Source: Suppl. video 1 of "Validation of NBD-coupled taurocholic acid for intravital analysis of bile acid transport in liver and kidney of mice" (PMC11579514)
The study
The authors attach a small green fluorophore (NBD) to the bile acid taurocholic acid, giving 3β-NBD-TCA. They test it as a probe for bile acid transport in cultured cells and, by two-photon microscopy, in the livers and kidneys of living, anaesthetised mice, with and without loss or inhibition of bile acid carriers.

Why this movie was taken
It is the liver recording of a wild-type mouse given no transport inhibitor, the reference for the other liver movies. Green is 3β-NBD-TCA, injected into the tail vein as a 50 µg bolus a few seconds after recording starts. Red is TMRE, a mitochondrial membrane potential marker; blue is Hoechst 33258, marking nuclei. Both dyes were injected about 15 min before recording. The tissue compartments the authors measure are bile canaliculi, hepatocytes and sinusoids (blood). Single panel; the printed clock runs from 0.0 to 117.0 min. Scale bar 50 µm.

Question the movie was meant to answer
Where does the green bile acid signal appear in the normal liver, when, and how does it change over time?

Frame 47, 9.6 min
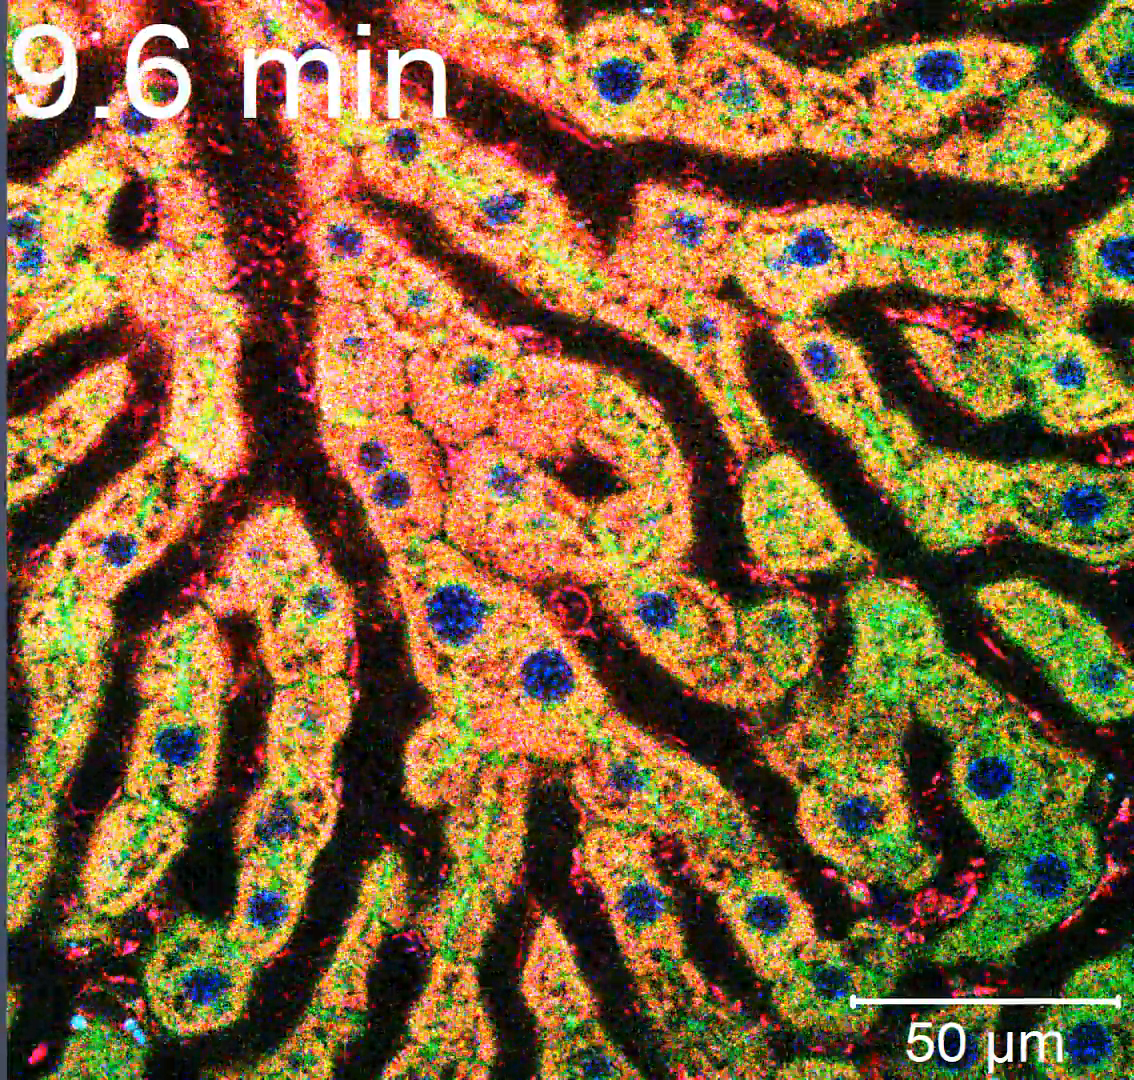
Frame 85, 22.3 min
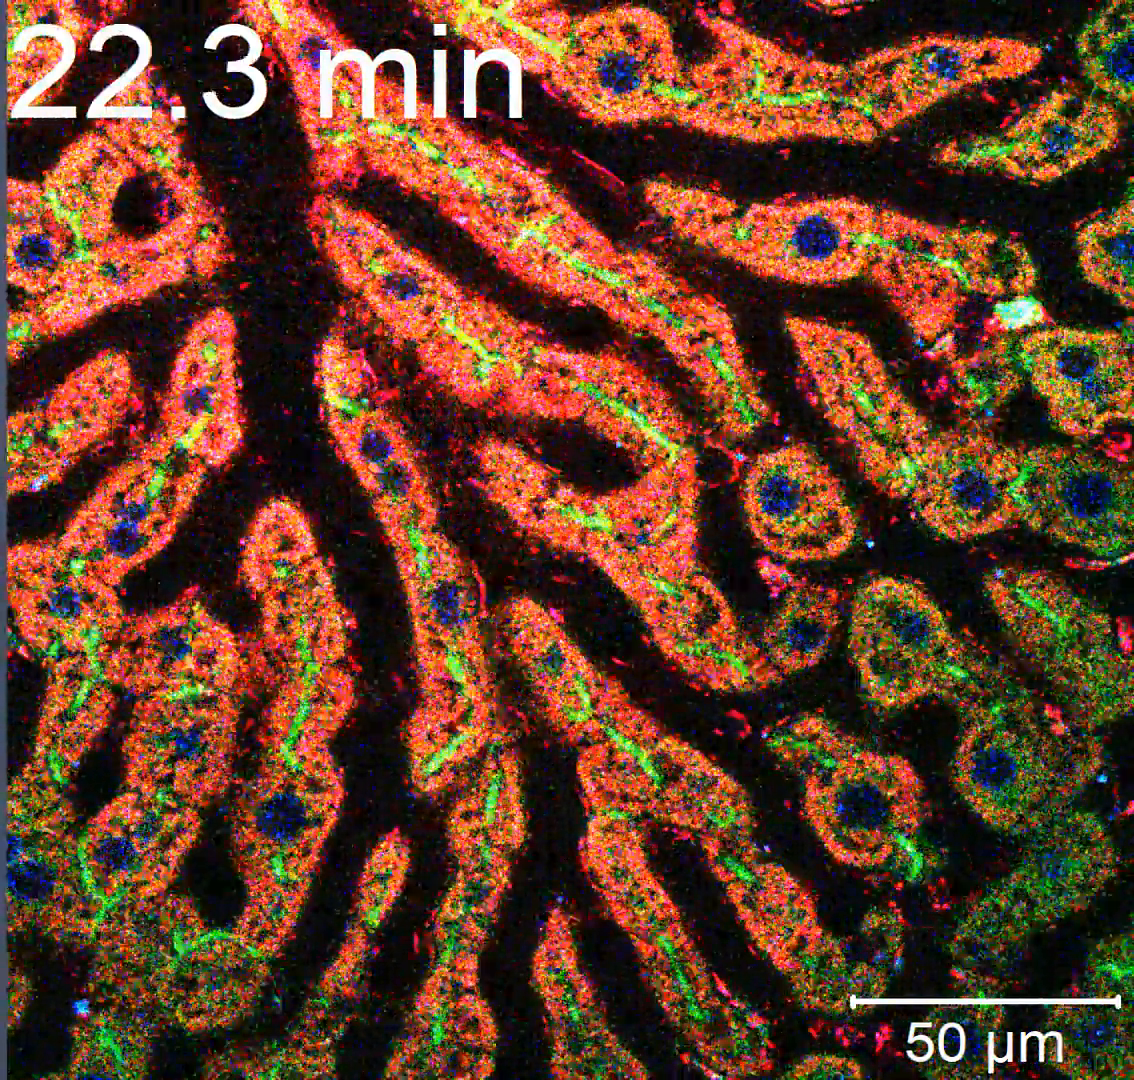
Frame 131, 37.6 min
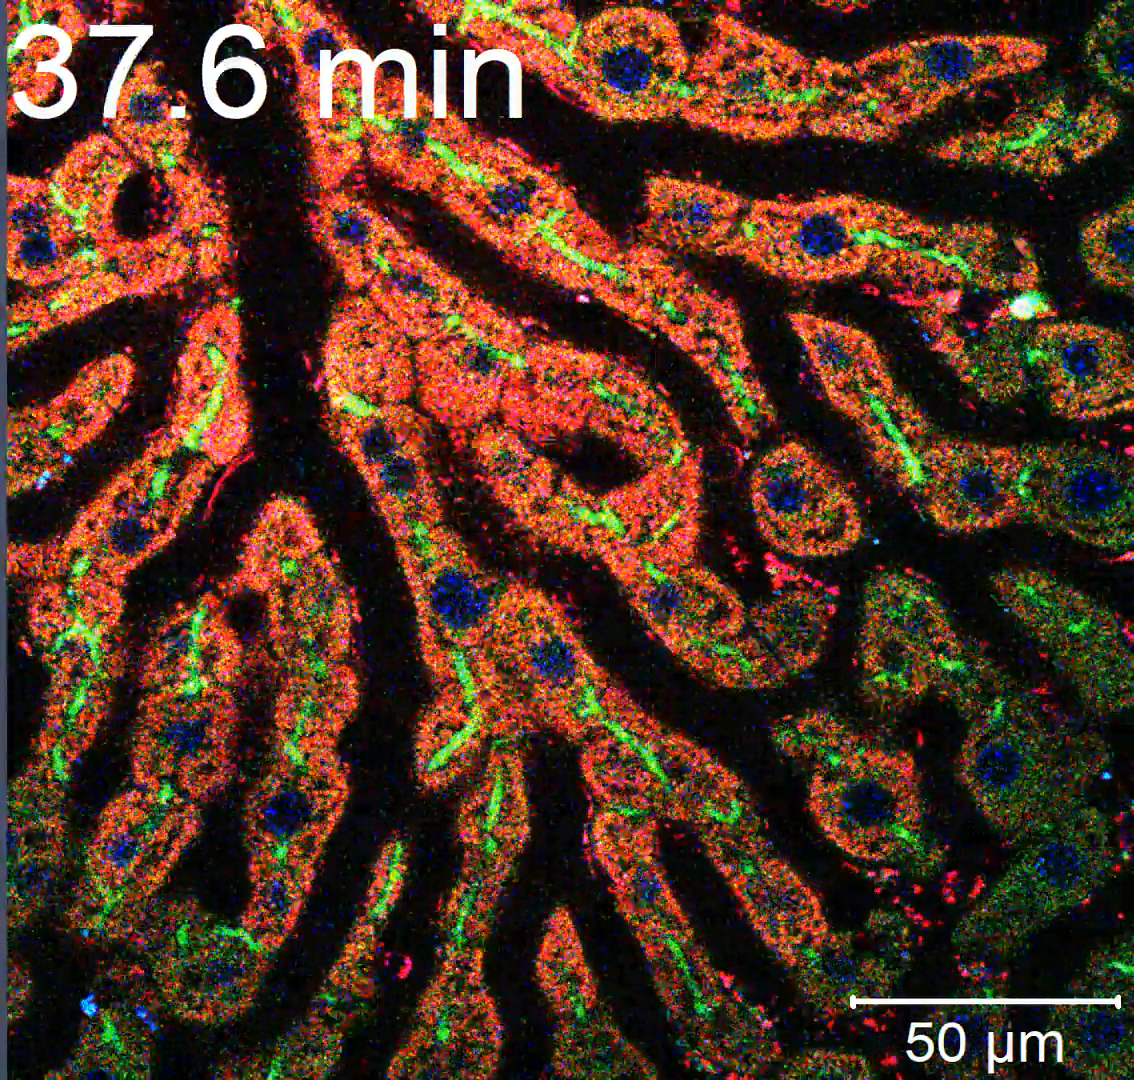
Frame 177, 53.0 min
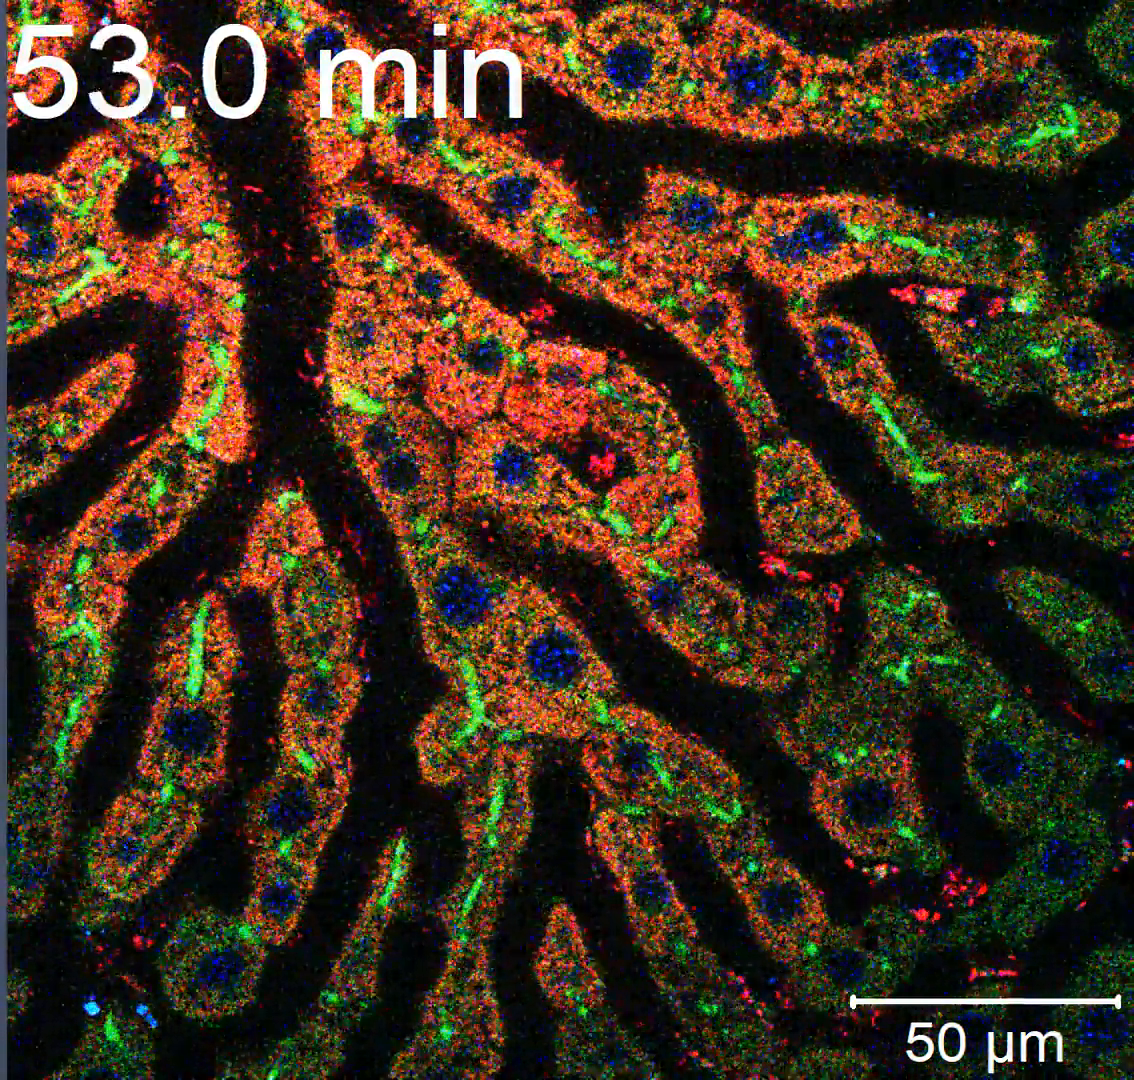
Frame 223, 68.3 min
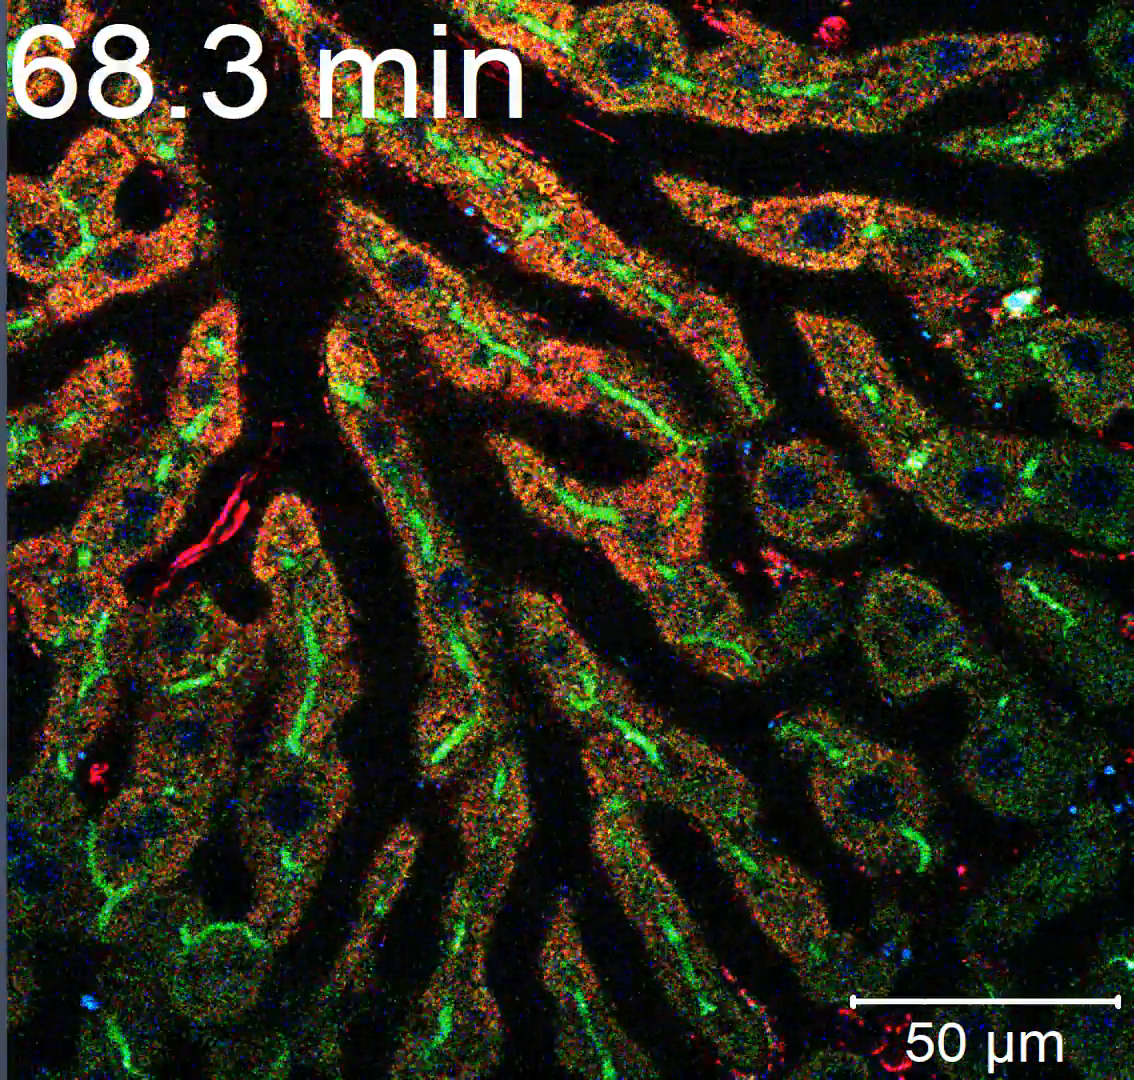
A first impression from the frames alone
Resident sinusoidal cells keep TMRE while hepatocytes beside them lose most of theirs. Frames: TMRE-rich bodies lie in the distal sinusoids by frame 47 and bodies are still bright there at frame 369, while adjacent hepatocytes have lost almost all TMRE. Knowledge: bleaching and blood washout should act on all cells in the scanned volume, whereas hepatocytes have a canalicular export route. Inference: the contrast favours hepatocyte-selective loss, such as efflux into bile or falling potential, over field-wide bleaching alone. The bodies change shape and may be replaced by newly arrived cells, so continuity is not proven.

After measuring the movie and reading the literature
One sinusoidal cell cluster outlasts fading liver cells
In one of four mouse liver recordings, one cluster of cells in a blood channel stays bright with a mitochondrial dye for nearly two hours while the liver cells beside it lose most of theirs; other bright cells mostly fade, leave or are replaced, and the cause is untested.

What needs saying first: the decisive tests (an unscanned field, TMRE in bile, a P-gp inhibitor, a cell label) cannot be run on these movies, and the repeat test came out against a general claim.

What is seen is one cluster in one of four liver movies. In the distal sinusoid bend thread-like red bodies are present from frame 47 to 369. Body A was tracked from frame 58 to 369 and was as bright at the end as at the start, with a weak stretch at frames 93-129; continuity is clear only from about frame 228. Three adjacent hepatocyte regions fell from 103 to 16, 87 to 12 and 35 to 11. Part of A is clipped, so a modest fade could hide. A was also picked because it was bright late.

Followed forward from frame 151, five of six bodies outlasted hepatocytes, but four of the six are this cluster. From frames 111 and 201 it was 12 of 18 and 2 of 4. In the other liver movies it was 1/9, 2/5 and 4/10; 4/10, 2/5 and 0/4; and a single usable body. Bodies B and D dimmed. Many bodies vanish or appear abruptly and motile red cells cross the field. Turnover explains most of the field and may include A.

Bleaching alone fits poorly: A did not fade, and in two of four movies hepatocyte loss followed time rather than scans, comparing the fast first 20 frames with 20 slow ones. The other two movies are equivocal. Kidney field red was nearly flat, but registered tubule regions fell slightly, so that control is weak. A share for bleaching remains open.

The mechanism is untested. Canaliculi are no redder than neighbouring cytoplasm after allowing for green bleed, so biliary export has no positive evidence here, although fast flow or a dark product could hide it. Falling potential cannot be separated from clearance.

The paper plots only green and uses TMRE as a morphology marker. The nearest opened result is P-gp-dependent TMRE staining in T cells; liver cell types differ in Mdr1 isoforms, with Mdr1b commoner outside hepatocytes. I hold different dye handling as the leading account at about 40%, with replacement by fresh cells close behind at about 35%.

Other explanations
(a) Turnover: fresh, dye-rich cells replace faded ones. FOR: abrupt loss or arrival (main 1050,690: 125 to 9; other3 41,380: 8 to 212); motile red cells at f349-359; A's variable area and weak stretch f93-129. AGAINST: A's near-continuous track and fixed place, clear from f228. Explains most bodies in the field; ~35% as the whole explanation including A.

(b) Field-wide bleaching alone. FOR: hepatocyte dye falls in 4 of 4 liver movies; burst losses in other2 and other4 are not zero; kidney falls slightly; B and D dim. AGAINST: A does not fade; burst in main and other3. ~12%. A contribution is not excluded.

(c) Persistent red is lysosomal or autofluorescent, not potential-dependent TMRE. FOR: no pre-TMRE frame; bodies also show blue; white/cyan debris nearby. AGAINST: thread-like changing shapes, low green. ~10%.

(d) Falling hepatocyte membrane potential. FOR: TMRE would report it. AGAINST: no independent sign; loss is similar across regions. Cannot be separated from clearance.

(e) Clipping or focus: limits the numbers (10-26% clipped in A; dip f93-129) but does not create the f369 contrast.

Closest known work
Nearest opened: PMC12213397 (passages). P-gp lowers TMRE staining in T-cell subsets and PSC833 restores it. Same: cell-type-dependent TMRE retention. Differs: T cells in suspension, no liver, no in vivo time course.
PMC12652808 (opened, passages): transporter mRNA in murine hepatocytes, Kupffer and endothelial cells; Mdr1a hepatocyte-predominant, Mdr1b NPC-dominant but low. Same cells; no dye imaging.
PMC3950152 (opened, passages): intravital Rh123 in mouse liver after ethanol; returned passages made no comparison with sinusoidal cells.
PMC7015412 and PMC3314654 (abstract openings only): MDR1 and other potential or rhodamine tracers in cells.
Left as new: one in vivo example of a sinusoidal cluster outlasting neighbouring hepatocytes in TMRE; its cause is untested.

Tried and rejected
Fixed-threshold object brightness over time: constant by construction. Body D fixed ROI, and D track before f87: scale bar contamination. First kidney dim-pixel ROI: rose through drift; the registered version fell, but is drifting and clipped. Canalicular red as proof of biliary export: none beyond green bleed. Burst measurement without bleed correction: green inflated red, redone. No duplicated frames in 4 of 4 liver movies.

